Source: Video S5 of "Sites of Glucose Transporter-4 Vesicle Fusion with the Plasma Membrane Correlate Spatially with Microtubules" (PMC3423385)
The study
The authors use live TIRF microscopy of cultured mouse 3T3-L1 adipocytes to examine how microtubules are arranged and behave near the plasma membrane, and what part they play in insulin-stimulated trafficking of vesicles carrying the glucose transporter GLUT4.

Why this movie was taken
It is one of several close-up views of microtubule behaviour at the cell surface. An adipocyte expressing 3xGFP-EMTB (three GFPs on the microtubule-binding domain of ensconsin, which labels microtubules) was serum-starved, then stimulated with 100 nM insulin; filming began about 5 min after insulin. There is a single greyscale panel, in which bright lines are labelled microtubules. TIRF shows only the thin layer of the cell next to the coverslip, so parts of a microtubule lying deeper are dim or not seen. Background was subtracted. Images were taken at 20 frames per s; the printed clock (min:sec) counts from the start of filming and runs from 00:00 to 00:37. Scale bar 2 µm.

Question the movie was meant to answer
Do the microtubules near the cell surface change shape or position over this time, and if so, in what way?

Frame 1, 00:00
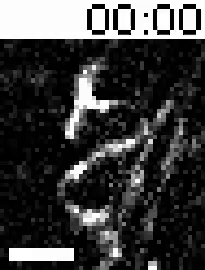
A fat cell's microtubules are stiff tubulin polymers that serve as tracks for kinesin and dynein, and they also grow and shrink at their ends. In adipocytes, insulin signalling through PI3K and Akt drives GLUT4 vesicles to the plasma membrane so that the cell takes up more glucose, and microtubules near the membrane probably help deliver or distribute those vesicles. This cell has had insulin for about 5 minutes, so the response should be well under way, but GLUT4 itself is not labelled. EMTB binds along the microtubule wall, so the movie tests whether the tracks themselves bend, slide, grow or shrink.

Several microtubules now lie within the thin layer at the membrane. One appears to curve through a tight hairpin about 1.5 µm across, dimmer at its turn, where it may dip deeper into the cell. Two microtubules meeting there could look the same. Thermal motion rarely bends so stiff a polymer this sharply, so motors, actin flow or growth against an obstacle may be holding it under load. Above it, a very bright forked structure is probably overlapping or bundled microtubules rather than a true branch. Fainter, roughly parallel microtubules beside the hairpin probably sit deeper. A single frame cannot show which of them are moving.

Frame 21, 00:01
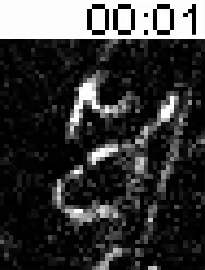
Within about a second the microtubules are bending, while the overall arrangement holds. The short side arm of the forked structure changes most: it starts nearly straight, then sags near its base as its far end curves up by roughly 0.3 µm, mostly in the last few tenths of a second. Microtubule tips typically grow only about 0.1–0.3 µm per second, and growth alone would not reshape the existing shaft, so a lateral force is more likely. Motors pulling or pushing on the shaft could supply it, as could cytoplasmic motion stirred by motors or actomyosin.

The hairpin's turn nearly doubles in brightness after about 0.6 s and becomes rounder, moving outward by only about 0.2 µm. A faint microtubule across the hairpin's open side brightens over the same time. Both are probably tilting in depth, bringing them closer to the membrane, though uneven EMTB signal and noise contribute. The hairpin's upper arm breaks up only for an instant at the end and is otherwise traceable throughout, so that gap is not evidence of a change in the polymer. The more continuous turn favours one curved microtubule over two meeting ends.

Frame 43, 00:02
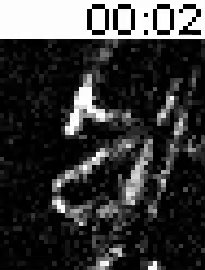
The microtubules keep bending and tilting without rearranging as a network. The hairpin's upper arm, patchy and bowed a second ago, straightens into an almost continuous line while its turn hardly moves. That continuity strengthens the case for one curved microtubule. The nearly fixed turn suggests that it is held there, perhaps by a crosslink or obstacle, while the arm flexes.

Across the hairpin's open side, a previously faint microtubule brightens along its length and for a while seems to close the loop. It has probably risen toward the membrane, since a tip did not visibly advance along it. Whether it joins the upper arm or only crosses it is unclear. The link to the brighter segment beyond fades, returns and fades again, fitting shifts in depth better than severing.

The fork's side arm loses its upward curl, appears to shorten, then faintly reaches out again within a few tenths of a second. Tubulin addition is too slow for that recovery, so bending or tilting is likelier.

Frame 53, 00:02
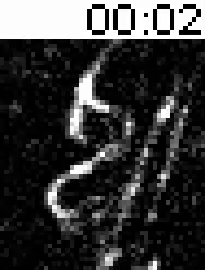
The fork's side arm and the hairpin now look like parts of one serpentine microtubule. Over about half a second the side arm reappears and arcs round to meet the hairpin's upper arm, making a second bend opposite to the first. The arm's earlier "shortening" was therefore probably a stretch dipping deeper, not a free end retracting, though two overlapping microtubules remain possible.

The hairpin's turn rounds and moves outward by about 0.2 µm while the upper arm goes from nearly straight to gently S-shaped, so the turn is less firmly held than I suggested. Alternating bends are what a microtubule does when pushed along its length while the surrounding cytoskeleton resists sideways movement. In LLC-PK1 epithelial cells such bends form mainly when stretches of microtubule are transported toward a transiently pinned point; inhibiting dynein makes them rarer, while inhibiting myosin has no visible effect (PMC4790857). Whether dynein acts here is unknown, because the force itself is unseen.

The microtubule across the open side now traces a long, nearly straight line past the hairpin, whose lower arm has faded, so it more likely crosses than closes the loop.

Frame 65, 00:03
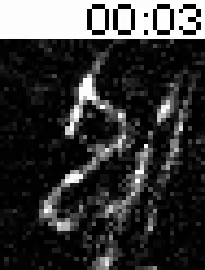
The serpentine microtubule is shifting sideways and along its length, not just flexing. Over about half a second the hairpin's turn moves roughly 0.3–0.4 µm away from the fork, while the fork's apex and the second, opposite bend stay almost in place, so the whole cell has not drifted. A bright patch on the shared arm travels the same way, as expected if existing polymer is being carried, though a shifting depth profile could mimic this. The speed, about 0.5 µm/s, is within the range of kinesin or dynein and faster than typical tip growth, but flow could also carry it.

The shaft is now nearly continuous from fork to hairpin, which strengthens the single-microtubule reading. The fork's other arm swings outward and loses its small hook.

I was too quick to conclude that the neighbouring microtubule merely crosses: part of it now curves repeatedly toward the hairpin's lower arm, so a connection is possible again.

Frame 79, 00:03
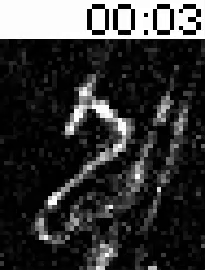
The serpentine microtubule keeps sliding lengthwise, and its two arms may be moving unequally. Over about 0.7 s the bright patch on the shared arm travels toward the hairpin's turn, mostly in the second half, covering roughly twice the turn's own displacement. Polymer fed along the upper arm into a loop whose lower arm is held would behave this way, though a changing depth profile could mimic it. The shaft also straightens between its two bends and the second bend sharpens slightly, as if compression is concentrated at the curves. A motor pushing this stretch is plausible but unseen.

At the fork, the brightest region shifts from the apex onto the side arm, while the other arm's end barely moves. That favours overlapping microtubules moving independently over a true branch.

The hairpin's lower arm now hooks upward, and faint, broken signal bridges toward the neighbour. Continuity between them looks more likely, but a crossing cannot be excluded.

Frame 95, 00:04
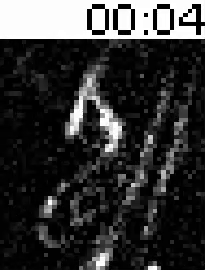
The serpentine microtubule's motion shifts from the hairpin to the second bend. Over about 0.8 s the side arm pivots steadily around the nearly fixed fork, closing the angle with the other arm, while the second bend moves inward by about 0.25 µm. The fork therefore behaves as a pinned crossing, probably held by a crosslink or obstacle, and the second bend is less anchored than I suggested. The hairpin's turn barely moves, and its bright patch advances another 0.3–0.4 µm and then stalls, so the lengthwise sliding has paused. A sideways pull at the bend, or release of stored bending energy, could do this.

In the last few tenths of a second the side arm and bend brighten and thicken, while the shared arm dims. The polymer is probably tilting, bend toward the membrane and shared arm deeper; breakage cannot be excluded, but the arm's remnants keep their course.

The neighbour again runs nearly straight past the hairpin, which weakens the case for continuity. The signal that had bridged to it does not simply vanish: beside the hairpin's lower arm a faint strand now curls back into a small oval, less than 1 µm across. The lower arm's inner end may therefore be coiling, although a second overlapping microtubule could look the same.

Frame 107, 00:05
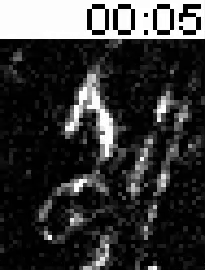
The microtubule is relaxing at its second bend while the hairpin curls into a rounder loop. Over about 0.6 s the side arm swings further inward and its hooked end straightens to point at the hairpin, while the fork stays nearly fixed. This unbending favours release of stored elastic energy, perhaps as a crosslink or motor let go, though a sustained pull could also do it.

The hairpin's turn hardly moves, but its upper arm reappears late and bows outward into an arch, and its lower arm curls inward toward a bright spot. Recovery this fast points to polymer rising back toward the membrane, so breakage at the previous dimming is now less likely.

The single-microtubule reading is weaker, however: the arch briefly reaches toward the side arm, but then mainly bends over toward the neighbour, leaving only a faint link to the side arm. A second, overlapping microtubule could explain that branch. The neighbour itself ends up in separate stretches just after looking more continuous, probably because of tilting rather than severing.

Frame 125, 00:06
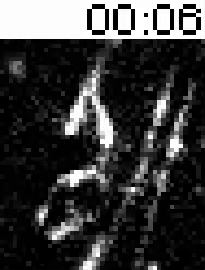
The hairpin's lower arm curls inward and stays curled, while its upper arm brightens into a strong arch. Over the first half-second the lower arm's inner end bends up toward the upper arm, almost closing a small loop, and it is still hooked that way at the end. A fainter strand meanwhile extends from the hook toward the neighbour. A microtubule stores elastic energy when bent this tightly, so a hook that does not spring back suggests a crosslink or a motor is holding it, though overlap of two microtubules could draw the same outline.

The arch becomes nearly twice as bright, while the shoulder between it and the turn dims. The dim stretch remains faintly traceable, so it has probably dipped deeper as the arch rose toward the membrane, rather than being severed.

The side arm straightens, and a thin, dimmer stretch again links it to the hairpin's upper arm. This revives the single-microtubule reading I weakened last time. At the fork, the other arm brightens and lines up with a faint stretch beyond the apex, supporting a separate microtubule crossing there.

The neighbour now follows a patchy but nearly straight course past the hairpin, again favouring a crossing. These straighter neighbours make bulk flow through the whole region less likely, suggesting local forces.

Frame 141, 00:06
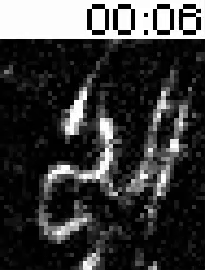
The serpentine microtubule resumes shifting toward the hairpin while its visible link to the fork is lost. Over about 0.8 s the side arm becomes continuous with the hairpin's upper arm, the second bend tightens to nearly a right angle, and a bright patch moves about 0.4 µm toward the hairpin's turn. This fits polymer being pushed lengthwise and compressed at the bend, perhaps by a motor.

The side arm's top dims abruptly, mostly within a few frames, displacing its bright end by over 0.5 µm. That is too fast for ordinary depolymerization, and faint signal persists above it, so this stretch has probably dipped deeper, though release of a free end is possible. The fork's other arm keeps its thin extension beyond the former apex, so the fork was probably two crossing microtubules, and the crossing is less firmly pinned than I suggested.

The hairpin squares off as its dim shoulder brightens again, making severing there unlikely. In the last few tenths of a second the hook on its lower arm fades and the arm points outward, perhaps an elastic release as a motor or crosslink let go, though tilting could contribute. A thin branch still leads from the second bend toward the neighbour, probably another overlapping microtubule.

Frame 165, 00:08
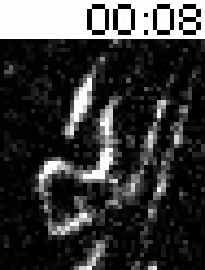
The side arm's lost upper stretch returns, so it had most likely dipped deeper rather than broken. It regains roughly 0.5 µm within about the first 0.4 s, well beyond normal tubulin addition, and its tip then leans away from the old fork, nearly parallel to the fork's other arm. That separation further supports two independent microtubules that had been crossing there.

The hairpin is meanwhile becoming a loop: a faint strand spans its open side, from the upper arm to the inner end of the lower arm, and grows clearer toward the end. It may be the lower arm coiling back on itself, or a second microtubule rising toward the membrane. The loop also tilts gradually, its upper shoulder bulging outward and its lower corner moving inward by about 0.2 µm each. Opposite movements along one shaft point to local forces, not drift of the whole cell. The second bend stays at nearly a right angle, so lengthwise sliding has largely paused but the curvature persists, probably because a crosslink or sustained load holds it.

The branch from the second bend briefly forms a curved link to the neighbour, then fades. This makes a second, overlapping microtubule plausible, but their continuity remains unsettled.

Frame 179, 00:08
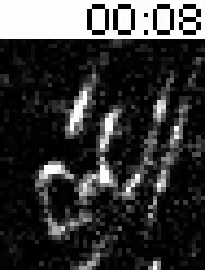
The shared arm buckles into a shorter, tighter wave. Over about 0.7 s the stretch between the hairpin and the second bend, nearly straight at first, sags toward the hairpin's lower arm, mostly in the second half, while the hairpin's shoulder and the bend itself hardly move. A shaft that bows between two nearly fixed points fits compression against local restraints, though a motor pulling it sideways could do the same.

On the bend's other side, the neighbour's lower end brightens and hooks up to the bend in a V, then the link partly fades. For a few tenths of a second a zigzag path runs from the hairpin through the bend to the neighbour, while the side arm meets it from above and dims just over the junction. This supports two overlapping microtubules, one probably linking hairpin and neighbour, so I may have been wrong to read the right angle as one sharply bent polymer. The dimming of the side arm and link probably reflects depth, not severing.

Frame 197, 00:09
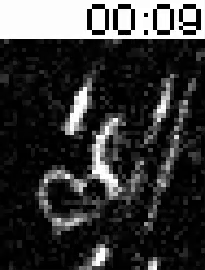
The side arm bows into a C and shifts toward its junction with the hairpin, as if existing polymer is being pushed lengthwise and forced to buckle. Over about 0.8 s its top moves about two pixels toward the junction, its middle bulges toward the hairpin, and the dim gap just above the junction fills in. From mid-interval a bright segment angles from the junction toward the neighbour, reaching about 0.3–0.4 µm farther by the end. A motor or sliding against a restraint could do this, but part of the segment may simply have risen toward the membrane.

The bright path now runs most smoothly from side arm to this segment, so the pairing I favoured, hairpin to neighbour, is less secure. A thin, kinked link still joins the hairpin to the junction, keeping two overlapping microtubules likely. The neighbour's hooked lower end fades as its upper stretch brightens, probably by tilting.

The hairpin's loop becomes rounder and more evenly visible, with little net movement of its turn. The nearly straight microtubule beyond the neighbour largely keeps its course, again pointing to local forces.

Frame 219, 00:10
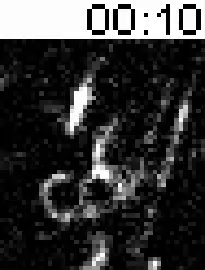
The microtubules coil further, and the open hairpin becomes part of a compact figure-eight. Within the first few tenths of a second, the segment from the junction, which had pointed toward the neighbour, curves round to meet the hairpin's lower arm, while the upper arm's kinked link bends down between the two. This outlines a second loop, roughly 1 µm across, that persists although its lower side stays faint and patchy. Such tight curves fit polymer pushed lengthwise against local restraints, probably by motors, but overlapping microtubules rising toward the membrane could trace the same outline.

The side arm may therefore continue into the hairpin's lower arm, so its apparent pairing with the neighbour is less secure. Later the junction segment again extends toward the neighbour's lower end, so the connectivity remains open.

The side arm dims above the junction, then partly recovers, which favours tilting over breakage. The former fork's other arm and the straight microtubule beyond the neighbour largely hold their courses, again suggesting local forces.

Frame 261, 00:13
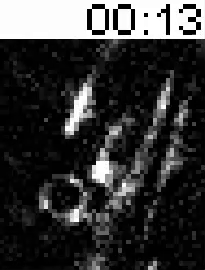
The ring holds steady while the second loop of the figure-eight folds up and comes apart. The second loop is clear at the start of these 2 s. From about 0.8 s the junction segment folds into a smaller loop on its neighbour side, and over the last half-second this collapses into a compact bright spot at the junction, probably overlapping polymer or a steep bend. The ring, about 1.2 µm across, keeps its place and stays patchy but closed, so this tight curvature persists rather than flickering. In gliding assays, motors pushing a microtubule behind a stalled end can curl it into such loops; that is plausible here, but unseen.

In the last few tenths of a second a faint stretch appears between the loops' base and a bright microtubule segment below it. It may be a tail of the coiled microtubule rising toward the membrane. At the lower end of the former fork's other arm, a short hook comes and goes, probably another microtubule changing depth.

The side arm gradually unbends from its C to a straighter slant, probably releasing stored bending energy. The neighbour becomes more continuous and nearly straight, running down to where the second loop's outer side lay. I may therefore have overread the figure-eight: part of its second loop may have been the neighbour overlapping the junction segment. Tilting in depth probably contributes to both changes.

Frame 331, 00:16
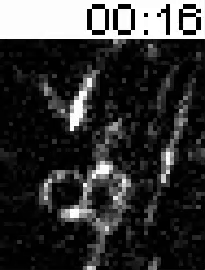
The microtubules now coil into a second loop beside the first, so the figure-eight returns. The bright junction spot unpacks into an arch over about the last 1.5 s as the loop's outer side fills in, giving a loop about as tight as the persistent ring. One explanation is that polymer pushed lengthwise, probably by motors, bulges sideways where the junction and ring resist it. Polymer rising toward the membrane could give the same outline.

The neighbour's lower stretch fades early and stays mostly dark while the loop sharpens, so the neighbour does not supply that outer side; I was too quick to call the figure-eight overread. A thin tail, visible through most of the interval, leads away from the loops' base and may continue the coiled microtubule.

The neighbour's loss is probably tilting out of the thin layer, though depolymerization is possible. Near the former fork, a faint filament comes and goes, then meets the bright arm in a V, probably another microtubule shifting in depth. The straight microtubule beyond the neighbour largely keeps its course, again favouring local forces.

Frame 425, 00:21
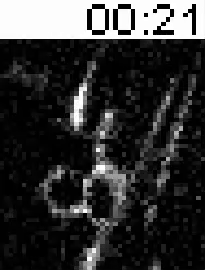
The coiled microtubules hold their shape: over about 5 s both loops of the figure-eight stay in place, with only the second loop's outer side flickering and becoming diffuse before it firms up again. The ring stays about 1.3 µm across. Free bent polymer would spring straight quickly, so crosslinks, sustained motor load or the surrounding cytoskeleton probably keep these bends in place. The tail below the loops persists and brightens, favouring a real continuation of the coil.

The side arm above the junction still flexes, staying bowed in a C for the first 2 s or more, then straightening into a nearly upright, continuous line. Movement above a stable coil suggests that restraint is strongest near the junction.

The neighbour reappears, first hooking toward the straight microtubule beyond it, then running nearly parallel to it down to the second loop's shoulder. It regains about 1 µm within about the last second, too fast for tubulin addition, so its earlier loss was probably tilting, not depolymerization. Whether it joins the loop remains unclear. The faint filament in the V does not leave at once but keeps flickering beside the other arm until the last second, as expected of a microtubule moving in and out of the thin layer.

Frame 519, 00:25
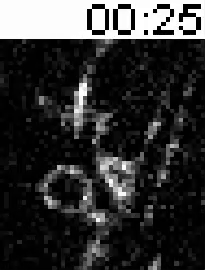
The ring holds its curvature while the second loop folds into a tighter coil, so the two loops are restrained differently. From about 1 s, the second loop's outer side resolves into two paths: a diagonal strand running down from the junction and a fainter strand outside it. Both blur into a diffuse patch around mid-interval, then sharpen by the end into a narrow triangular loop well under 1 µm across. Polymer still being pushed from the side arm into a stalled coil, probably by motors, could fold this way. Overlapping microtubules shifting in depth could look the same, and the mid-interval blur fits polymer moving fast or lying deeper.

By the end the ring closes fully on itself. The dark space between it and the diagonal strand is what remains of the second loop's interior, and both the strand and the ring's base still lead to a bright spot at the top of the tail. The second loop has therefore been folded rather than cut off, and it remains open whether the tail belongs with the ring or with the coil. The neighbour and the straight microtubule beyond it become patchier but keep their courses, again favouring local forces.

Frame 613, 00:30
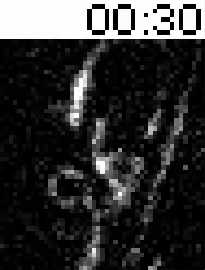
The two loops now behave differently: the ring tightens while the folded coil reopens. In roughly one second, starting about 1.5 s into the interval, the ring shrinks from about 1.25 to 1.05 µm across, mostly by its side away from the coil moving inward, and it then holds that size. Its circumference falls by roughly 0.5–0.8 µm just as the coil widens, so polymer may have been drawn out of the ring toward the coil, by a motor or by release of compression. Tilting could account for some of the apparent shrinkage, and probably for the ring's dimming, since the straight microtubule nearby does not dim over the same seconds.

The coil's triangle first widens, then rounds into a small loop over a crossing strand. Its outer side finally fades as the diagonal strand and junction brighten. Stored bending energy may help open it, but overlapping polymer changing depth could contribute. Above it, the side arm collapses to a compact spot, arches, then straightens into an upright stretch rejoining the junction, which argues against severing.

The tail aligns with the coil's base mid-interval but less clearly at the end, so its pairing is not settled. The straight microtubule beyond the neighbour becomes more continuous on the same course, again favouring local forces.

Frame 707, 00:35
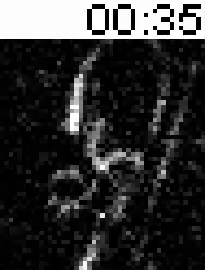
The folded coil opens into an arch, as if the compression or crosslinking that kept it folded has eased. The diagonal strand across it fades within about the first second, leaving a path that runs from the junction over the arch and down the outer side. That arch then persists for about 4 s, so the bend is probably still restrained at the junction and base. A faint strand partly crosses below the arch again after about 3.5 s, so the fold may not be fully undone, or another microtubule lies there. By the end the side arm, which flickered throughout, joins the arch through a sharp bend, fitting one serpentine microtubule.

The coil's base meets the tail for long stretches of the interval, so coil and tail look the likelier pair. The ring stays about 1.05–1.1 µm across, so its tightening has stopped.

The former fork's other arm keeps its position to within about 0.2 µm, too little to distinguish slow sliding from tilting. The neighbour briefly reaches the arch's shoulder, then separates, again favouring overlap, while the straight microtubule beyond keeps its course.

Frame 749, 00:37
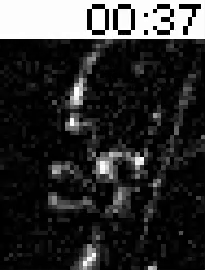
The arch keeps its tight curvature for these last 2 s, so it is probably still restrained at the junction, where the signal becomes brighter and thicker, consistent with overlapping or steeply bent polymer. The side arm above it shifts its upper end toward the former fork's other arm, and from about 0.8 s a continuous faint path runs from that arm's lower end down to the junction. The path dims slightly but lasts to the end. These two arms may therefore be one continuous microtubule, so I was too certain that the fork was two crossing ones, though overlap remains possible.

The ring keeps its size and place. A gap opens on its side away from the coil and its base reaches toward the coil's base, but as much of its outline can be traced as in the previous 5 s, which suggests tilting and weak signal more than uncoiling. The neighbour fades to spots while the straight microtubule beyond keeps its course. Over the whole movie, then, microtubules bend, coil and probably slide locally, most likely under motor or cytoskeletal forces not visible here.

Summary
Microtubules in this insulin-treated fat cell are tracks for motor proteins, and here the tracks themselves move. At 00:00 a forked structure lies above a hairpin. By 00:03 the side arm and hairpin look like one serpentine microtubule, whose turn shifts about 0.3–0.4 µm in half a second. The side arm then pivots, loses its visible link to the fork (about 00:06) and meets the hairpin at a near right angle (00:08), as a faint strand closes the hairpin into a loop. By 00:10 this is a ring about 1.2–1.3 µm across with a second loop beside it, which partly comes apart (00:13) and re-forms (00:16). The second loop folds (about 00:25); near 00:28 the ring shrinks to about 1.05 µm as the coil opens, and the coil is an arch from about 00:31. At 00:37 the ring is dimmer and gapped but still in place. The straight microtubule also dims by about 40% after 00:16, so late fading is probably partly bleaching. Alternating bends and coiling fit polymer pushed lengthwise against local restraints, probably by motors, but no force generator is labelled. Overlap and tilting in depth leave the connections uncertain.

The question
Yes: some microtubules near the surface clearly change both shape and position. They bend, swing sideways and coil within seconds, as 00:00, 00:03, 00:08 and 00:16 show, and tight bends persist to 00:37. A straight microtubule just beyond keeps its course to within about 0.2 µm, so whole-cell drift cannot explain this. The movie answers the question only partly as to how they move. Lengthwise sliding is likely, but without fixed marks on the polymer, changing depth could mimic it. Growth, shortening and breakage are not established. The movie also cannot show whether insulin causes the motion, because it has no unstimulated comparison, or whether GLUT4 vesicles are affected. A companion movie of an adipocyte labelled with tubulin instead of EMTB also shows loops, so the EMTB label is not required for them.

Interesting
1. The ring's tight curvature lasts almost 30 s, although a free microtubule should spring straight. In LLC-PK1 epithelial cells, bends form as dynein drives stretches of microtubule toward pinning points that typically last 20–40 s, and inhibiting myosin had no visible effect (PMC4790857). Crosslinks, sustained motor load or a damaged, softened lattice could hold the ring here. I am fairly sure of the persistence, unsure of the cause. Laser cutting the loop, or acutely inhibiting dynein, kinesin-1 or myosin II, would test for stored stress and its source.

2. Coiling microtubules lie within 1–2 µm of a nearly straight one. Forces or anchoring may differ between individual microtubules, perhaps with tubulin modifications. The contrast is clear; the explanation is a guess. Staining the same cell afterwards for acetylated and detyrosinated tubulin, and imaging actin, would help.

3. Stretches of 0.5 µm or more vanish and return within about a second, too fast for ordinary growth. They probably tilt toward and away from the membrane, which could alter vesicle delivery. I am moderately confident of tilting, but delivery is speculative. Multi-angle TIRF with EB3 and labelled GLUT4, with and without insulin, would test both.

